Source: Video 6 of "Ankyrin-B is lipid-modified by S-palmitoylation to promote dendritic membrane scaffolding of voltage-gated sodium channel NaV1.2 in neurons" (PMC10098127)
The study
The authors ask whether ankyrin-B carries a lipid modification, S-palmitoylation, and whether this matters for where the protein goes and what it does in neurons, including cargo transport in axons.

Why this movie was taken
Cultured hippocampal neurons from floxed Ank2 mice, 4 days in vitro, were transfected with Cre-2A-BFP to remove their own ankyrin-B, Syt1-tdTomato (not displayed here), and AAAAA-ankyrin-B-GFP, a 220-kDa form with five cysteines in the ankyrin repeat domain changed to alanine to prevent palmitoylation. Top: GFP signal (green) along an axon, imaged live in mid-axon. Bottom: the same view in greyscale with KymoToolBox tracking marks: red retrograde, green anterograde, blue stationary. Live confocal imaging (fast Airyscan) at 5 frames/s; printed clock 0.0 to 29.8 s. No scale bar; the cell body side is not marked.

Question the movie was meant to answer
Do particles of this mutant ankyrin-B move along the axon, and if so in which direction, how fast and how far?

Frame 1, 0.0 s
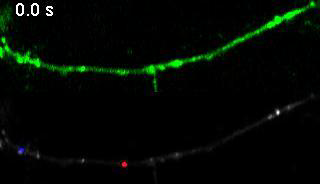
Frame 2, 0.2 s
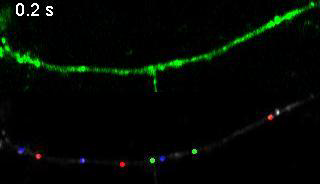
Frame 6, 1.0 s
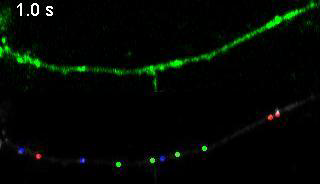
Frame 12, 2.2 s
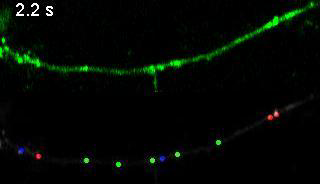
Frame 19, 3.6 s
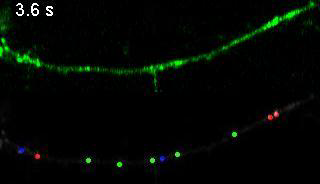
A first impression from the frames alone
Parked particles carry directional labels that may come from one tiny mid-movie step. Seen: two particles labelled anterograde near the side process and one labelled retrograde at the distal swelling stay put for nearly the whole movie. Their marks shift minutely and almost together between about frames 73 and 77, the first two forward and the third back, while the neighbour labelled stationary does not shift. Opposite shifts argue against stage drift. Inference: a straight two-point line on a kymograph with a small net offset would round to the next pixel at its midpoint, giving exactly this. Such particles would then count as motile. This matters directly for the study's motility fractions, speeds and run lengths, though a minimum-displacement filter could have removed them.

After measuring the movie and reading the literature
Parked particles labelled as moving by one-pixel lines
Several protein spots that stay in place are marked as moving forward or backward, and the marks shift by only one or two pixels at the exact middle of their own track, which points to slightly tilted tracing lines; whether these marks entered the paper's motility numbers is unknown.

What could not be tested comes first: the tracing-line coordinates, the plug-in's stationary limit and the per-axon counts were not available, so the cause is inferred and the effect on the statistics is unknown.

The movie asks whether palmitoylation-dead ankyrin-B particles travel along the axon. Some clearly do: runners cross over 10 um at about 1.5-3 um/s. Beside them sit parked particles whose colour code misleads.

The first reader's observation is right for all three marks. Two parked spots near the side process are green (anterograde), one in the distal swelling is red (retrograde); they step at frames 76, 75 and 75, forward for the green and back for the red, while the blue neighbour stays put. The timing is telling: each step falls at the midpoint of that mark's own track. Across six movies, covering four axons, this holds for 21 of 23 traced directional marks, or 18 of 20 once movie 4, which repeats three lines of movie 6, is dropped. A straight line between two hand clicks, rounded to pixels, would do this.

The images do not shift: drift across frame 75 is at most 0.08 px in all six movies, while a planted 1-px shift is recovered. Of 11 parked particles measured, none shows a jump, and the sign of the slow trend agrees with the label in 5, disagrees in 5 and is zero in 1. For one wild-type axon traced in two channels, seven parked spots got opposite colours three times, colour versus blue twice, and the same colour twice.

Some results go against the reading. P1 really creeps forward, by up to 0.16 um, so its line may follow a tiny true offset. One two-pixel track in movie 5 steps only at 0.74 and lacks the expected earlier step. One movie 2 mark shows no net shift, and a few blue marks move by 0.2-0.6 px.

Fig. 5A and 5C print these vertical red and green lines without comment. The Methods passages and the whole supplement text give no cut-off. Nearest is an ankyrin-B paper using the same plug-in, with motile above 3 um and stationary below 2 um; the tracks here, at most about 0.35 um, would be stationary. Raw movie 6 labels, about 13% stationary by my count, differ from the printed dots of about 35-58%, hinting at later reclassification but not proving it.

Verdict: observation confirmed, line rounding strongly supported on these four axons, consequence untested. A labelling artefact with a known remedy.

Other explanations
(1) Stage or focus drift: against, image shift across frame 75 at most 0.08 px in 6 of 6 movies, marks shift in opposite directions, steps follow each track's own midpoint; about 1%. (2) True slow directed creep, correctly labelled: for, P1 creeps in the labelled direction, and P2, G224, G252 and R279 also agree in sign; against, marks jump once rather than drift, 5 of 11 disagree in sign, blue particles creep by similar amounts (0.04-0.68 px), colours conflict between channels in 5 of 7; about 3% as the general cause of the step, though a tiny real offset may tilt some lines, P1 most likely. (3) Video compression: explains centroid scatter, not a lasting step timed to each track; below 1%. (4) Concerns the consequence, not the cause: the colours are display only, and a displacement or speed rule was applied before counting. For: other groups with this plug-in state such rules, and raw movie 6 labels, by my count from Fig. 5C, give about 2 of 15 stationary and 7 of 15 anterograde, unlike the printed mutant dots (about 35-58% and at most 24%, by eye). Against: no rule was found in the paper, and moving P1-P3 to stationary (5 of 15 each) still does not match the dots; the unit of a dot is not stated. About 70%.

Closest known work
PMC8610419 (passages opened), nearest: ankyrin-B neurons, KymoToolBox for the colour code; motile above 3 um net displacement, stationary below 2 um, manual quantification. Same plug-in and protein; differs in stating a rule. PMC5078996 (passages opened): KymoToolBox, 0.2 s frames for 30 s; static particles or those below 0.2 um/s not analysed. PMC6692109 KymoButler (passages opened): manual kymograph tracing is prone to unconscious bias. PMC10823734 (passages opened): different macro, stationary particles excluded from velocity. PMC10098127 (source, passages opened). What is left: only the demonstration, in this paper's movies, that directional labels on parked spots come with a midpoint pixel step; none of the passages read describes that. The remedy is already known.

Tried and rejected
First clustering gave wrong step frames where same-colour marks overlap or the background saturates; repeated with single-blob tracing and a median filter, which still misplaced P3 in movie 6 (frame 92), resolved by the blob edge. The quarter-step prediction for a 2-px line was tested on G262 and failed. Automatic linking fragmented reversing tracks and was used only for runner speeds. Movies 4 and 6 were tested for wholesale copying: P1-P3 agree, but the particle at x 37 differs (red, green, blue in 6; blue throughout in 4). Published fractions could not be recomputed. Searches found no paper describing this artefact.

